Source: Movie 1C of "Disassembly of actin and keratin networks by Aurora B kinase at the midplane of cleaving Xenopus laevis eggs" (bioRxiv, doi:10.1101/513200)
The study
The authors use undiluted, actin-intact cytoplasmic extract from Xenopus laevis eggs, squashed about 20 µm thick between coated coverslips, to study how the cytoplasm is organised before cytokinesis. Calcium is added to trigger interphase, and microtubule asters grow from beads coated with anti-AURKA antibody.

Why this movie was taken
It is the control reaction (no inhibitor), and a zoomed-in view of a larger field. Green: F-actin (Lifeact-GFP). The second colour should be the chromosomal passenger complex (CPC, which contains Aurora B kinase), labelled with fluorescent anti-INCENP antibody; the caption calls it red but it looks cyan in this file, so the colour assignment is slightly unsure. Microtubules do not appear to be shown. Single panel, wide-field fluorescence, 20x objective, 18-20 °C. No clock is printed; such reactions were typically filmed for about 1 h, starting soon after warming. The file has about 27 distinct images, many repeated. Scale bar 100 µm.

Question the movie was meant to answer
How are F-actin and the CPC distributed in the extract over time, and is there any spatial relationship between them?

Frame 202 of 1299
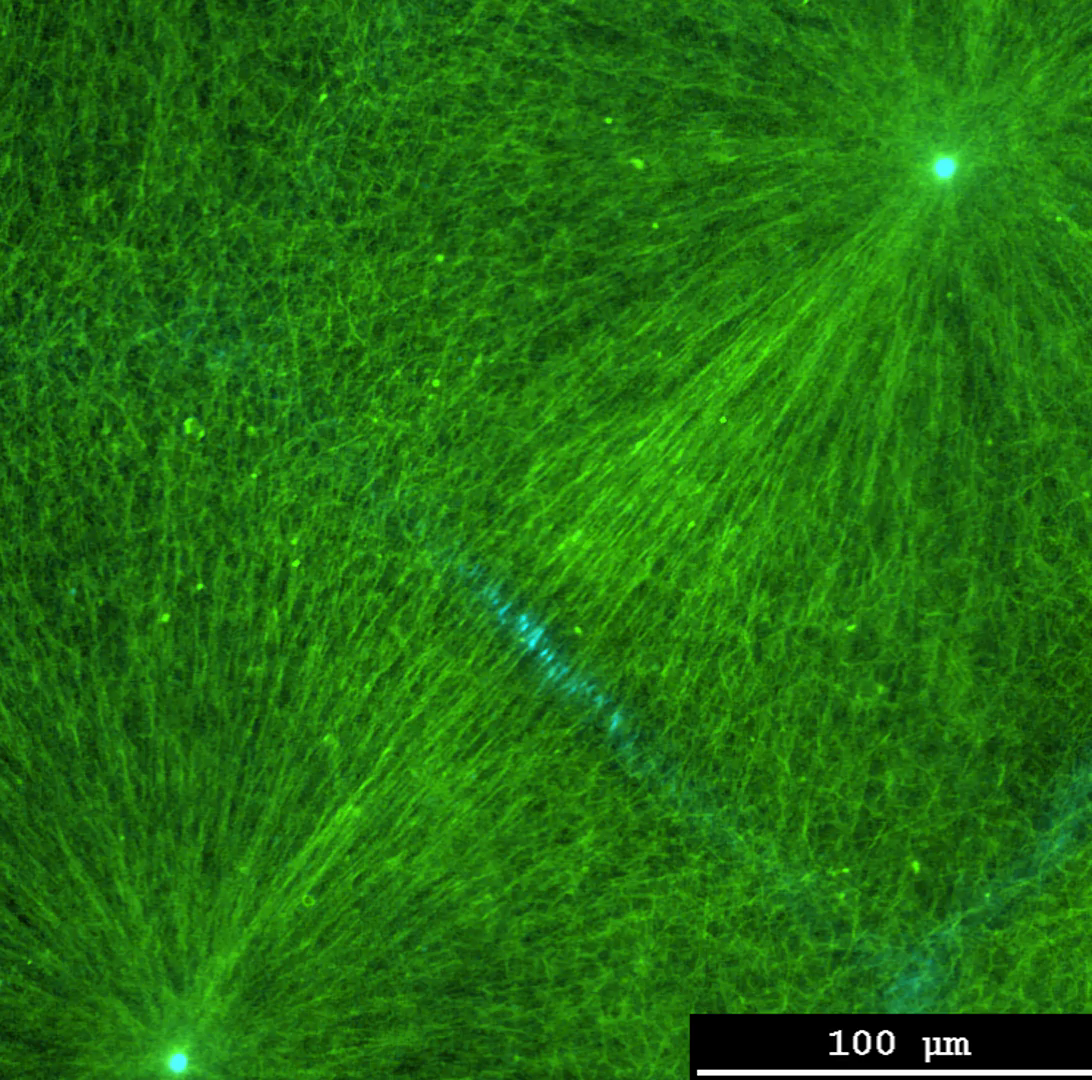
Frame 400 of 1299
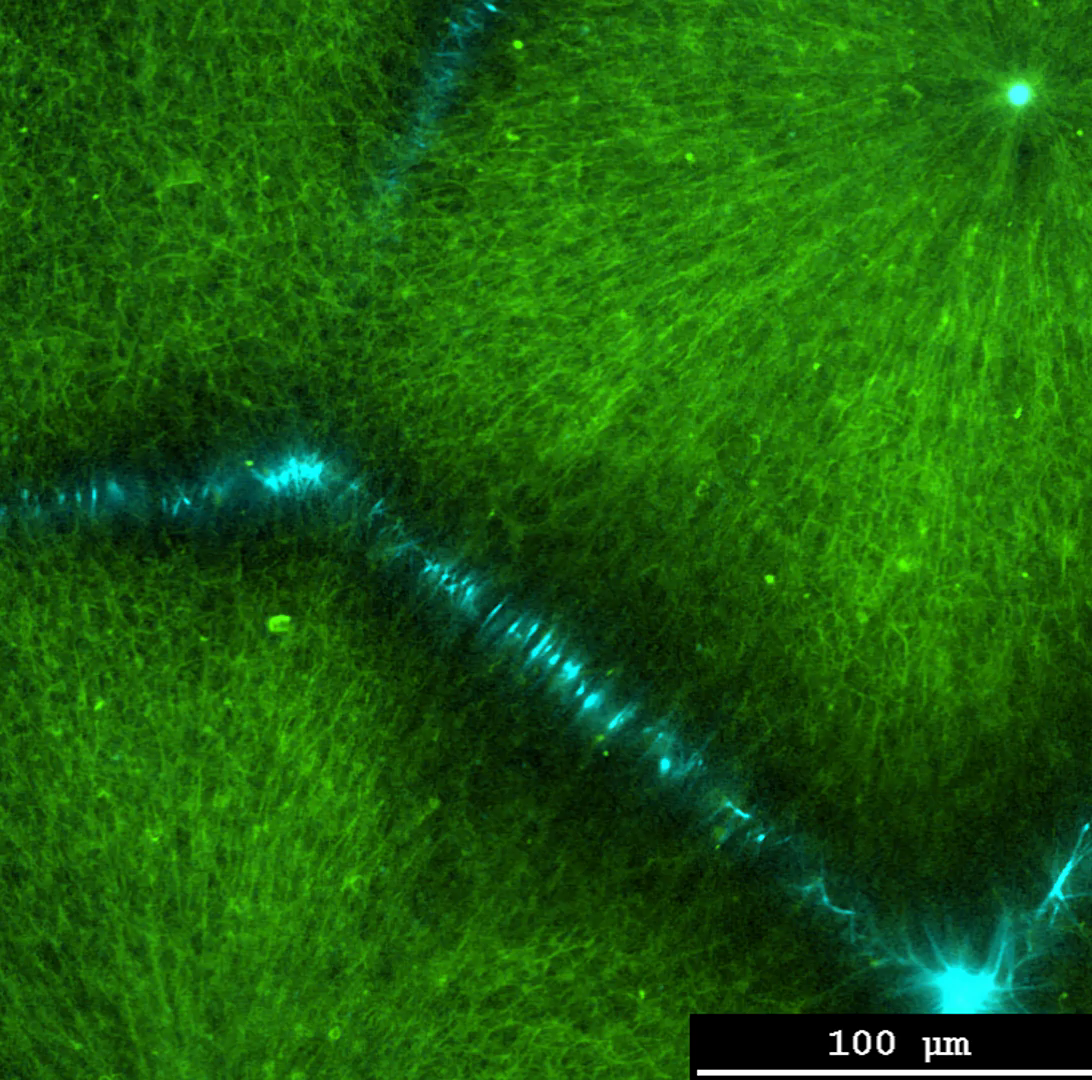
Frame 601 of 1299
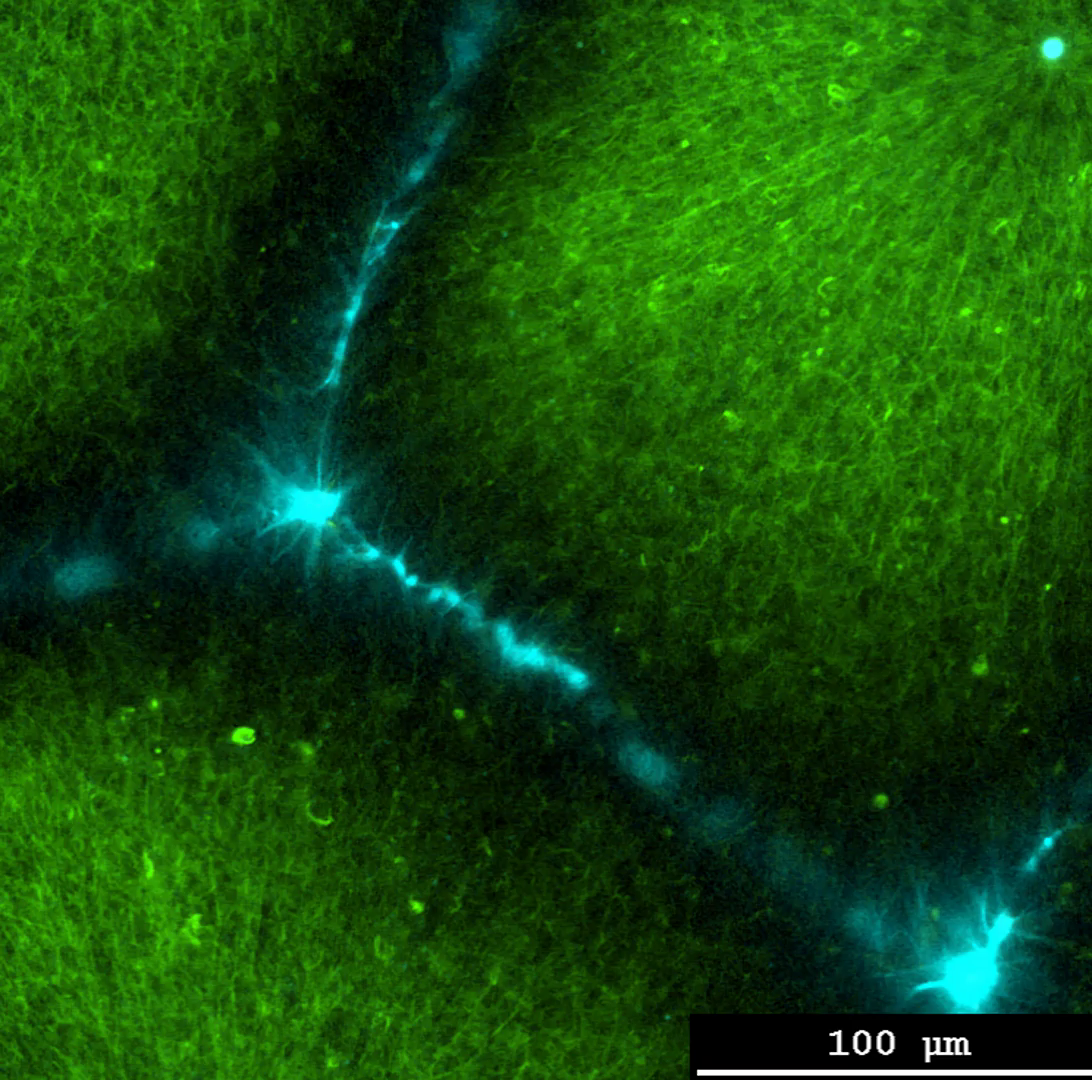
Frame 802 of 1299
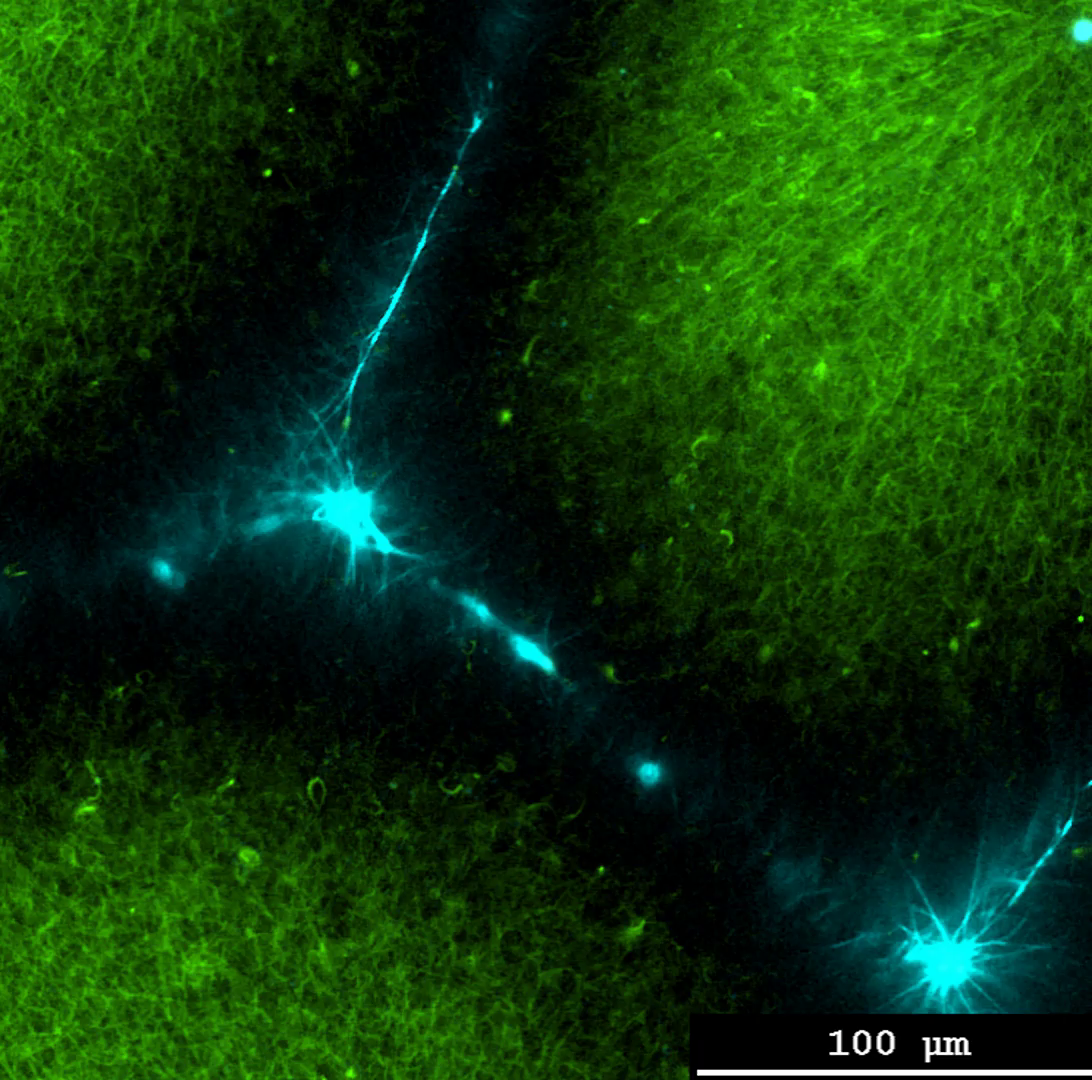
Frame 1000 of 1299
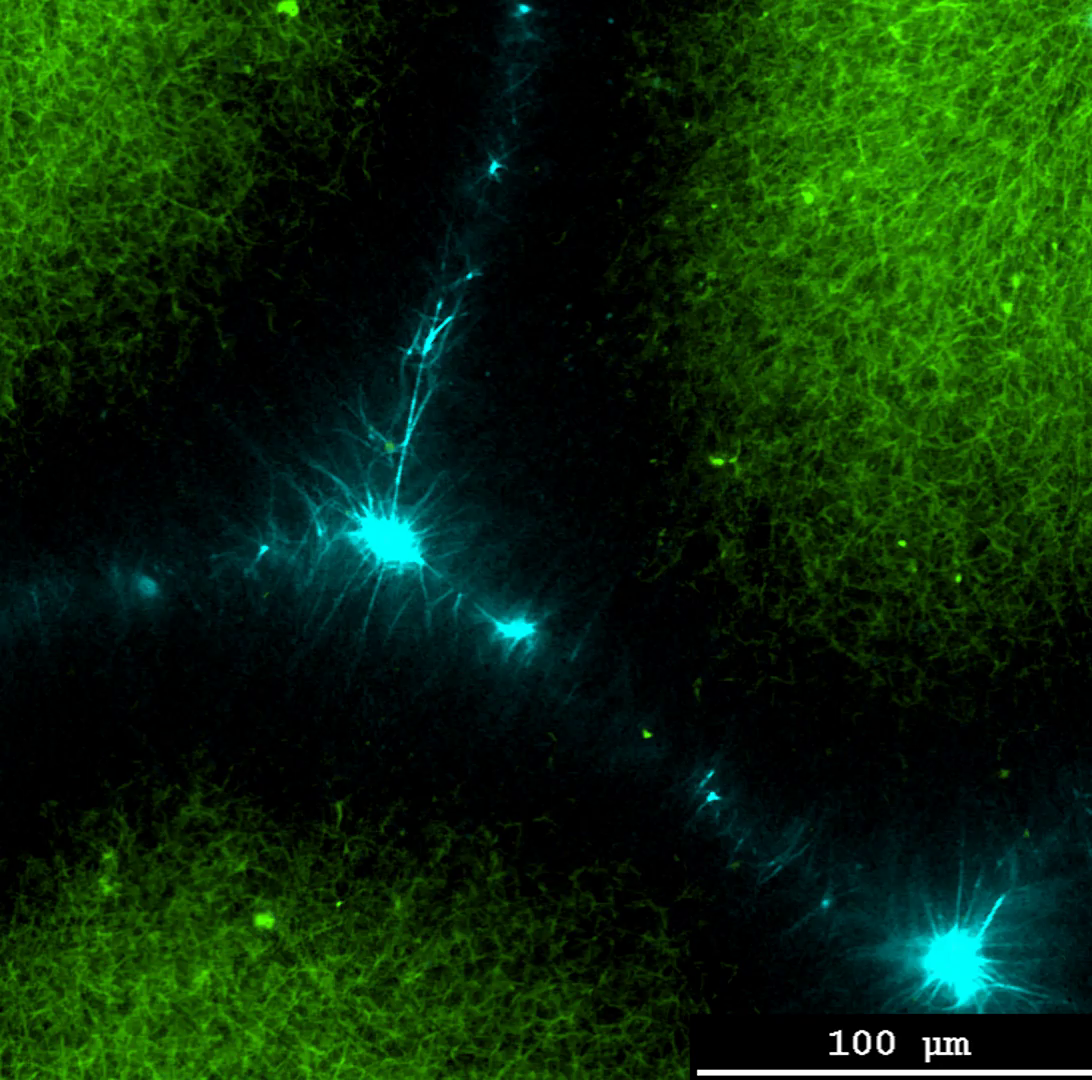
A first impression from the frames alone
CPC structures turn by about 90 degrees: transverse streaks become cables along the boundary. Frames: at 202-465 CPC forms a ladder of short streaks crossing the boundary, as expected for antiparallel aster microtubules. By 572-680 the same stretch is a beaded line running along the boundary, and at 680-802 the upper boundary zips into one straight cable tens of micrometres long. Simple lateral bundling should thicken transverse streaks, not give long lengthwise fibres. Inference: overlaps lose their aster connection and are rotated or pulled end-to-end, or new microtubules grow along the boundary. Tension would explain how straight the cable is at 802.

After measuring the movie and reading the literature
Bundles crossing an aster boundary become lengthwise cables
In one field of one frog egg extract reaction, the short Aurora B-coated microtubule bundles crossing the border between asters gave way within minutes to microtubule cables running along it (clearly at 3 of 7 borders measured), whereas both borders measured in a separate keratin-labelled control kept the crossing pattern.

First, the limits. No single bundle could be followed, so turning is not shown, and no independent movie repeats the change (0 of 2). Polarity, tension and motors cannot be tested in these files.

When two microtubule asters meet in frog egg extract, their overlap recruits the CPC, which carries Aurora B. Early here the CPC forms a ladder of short streaks crossing the boundary. The first reader saw it replaced by fibres running along the boundary.

At the upper boundary that is correct. Order goes from -0.11 to +0.49 in one imaging interval (about 1.4 min, inferred) and reaches +0.80 at frame 805. Simulated dot rows stay below about +0.35 and crosswise streaks read near -0.7. The cable is continuous for 56 um and about 1.3 um wide. Between the two stars the streaks gather into clumps, partly out of focus, and the score barely passes the dot limit. There I accept clumping, not reorientation.

The reader's stated refutation was tubulin showing only crosswise bundles. In Movie 1B, the same field, the upper lengthwise cable contains tubulin, and colour leak does not explain it. Of seven boundaries in that field, tubulin becomes clearly lengthwise in three, marginally in two, and not beyond the dot limit in two. This measurement is cruder: at the star-to-star band its CPC score contradicts the sharper movie. The switches come at different images, which argues against one focus jump.

In keratin Movie 3A both boundaries measured stay crosswise to the end; Movie 3C does so by eye. Fig 3B, a similar reaction at 25 min, also shows a ladder. The barasertib movie has no CPC line. I therefore claim the change for one field only.

My preferred reading is zippering: bundles cross-link obliquely, merge lengthwise and condense into foci. V- and Y-shaped forms and late star-like foci are seen; the process is inferred. New growth along the boundary remains a serious rival. The reader's contrast with 'simple lateral bundling' is too strong, since zippering of angled bundles is lateral bundling. Tension is not established: the cable is bent and broken two images after its straightest point.

The source passages I read do not mention the change, and Figs 1-4 and 6 do not display it legibly; Fig 5, on zygotes, was not opened. The nearest opened paper describes Aurora B-dependent, plus-end-inward asters that fuse. The earlier Nguyen and Field papers were not read, so absence from print is not established.

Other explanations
(1) New microtubules grow along the boundary from CPC-rich foci or stars while crosswise bundles disappear. For: cables often touch a star; purified CPC condensates make parallel bundles (PMC10876603, abstract only). Against, weakly: mean CPC signal of the upper band changes little over the switch (50 to 63); oblique intermediates. About 25%. Untested.
(2) Rotation, end-to-end pulling under tension, or shear along the boundary. For: straight 56 um cable; Fig 3 shows easy pressure-driven flow along cleared channels. Against: forks point to merging; no rotation followed. About 12%. Untested.
(3) Focus change mistaken for a cable. It may explain much of the star-to-star stretch. Against it for the upper boundary: sharp 1.3 um cables at 655-805 with S above the blurred-dot limit. About 10% as main cause.
(4) Unresolved row of crosswise bundles. Disfavoured for the upper cable: continuous, forked, tubulin-positive. About 3%.

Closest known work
NEAREST OPENED: PMC12516129 (passages). Same: Xenopus extract, Aurora B-dependent bundles, centres that fuse, and an explicit likeness to antiparallel division-plane bundles; matches the late foci. Different: acentrosomal asters, and no crosswise-to-lengthwise change at an aster boundary in the passages read. What is left as new: that change, and its absence in other reactions.
PMC7759381 (opened by passages): same extract and CPC-positive zones, about aster movement; no bundle reorientation in the passages read.
PMC10876603 (abstract only): CPC condensates generate parallel bundles in vitro; no asters.
PMC6616649 and PMC6200392 (abstracts only): PRC1/KIF4A overlaps in purified systems; no turning.
PMC13640693 (abstract only): midplane fluidization and flow.
Nguyen et al. 2014 and 2018 and Field et al. 2015, the likeliest places for this, did not come up in the searches and were not read.

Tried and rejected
Colour leak as the source of tubulin in the upper cable: rejected by the same pixels in Movie 1A. Saturation: under 1.3% of band pixels. Round or blurred dots: cannot reach the upper-boundary value, but can explain most of the star-to-star value and 2 of 7 tubulin peaks. Skeleton length ('longest lengthwise'): dropped, it joined noise and crosswise pieces; replaced by continuous run length. CPC-channel S in Movie 1B: not relied on, because it contradicts Movie 1C at the star-to-star band. A general rule for CPC boundaries: rejected by Movie 3A (2 of 2 crosswise) and by eye by 3C. First frame-matching run printed nothing; redone.

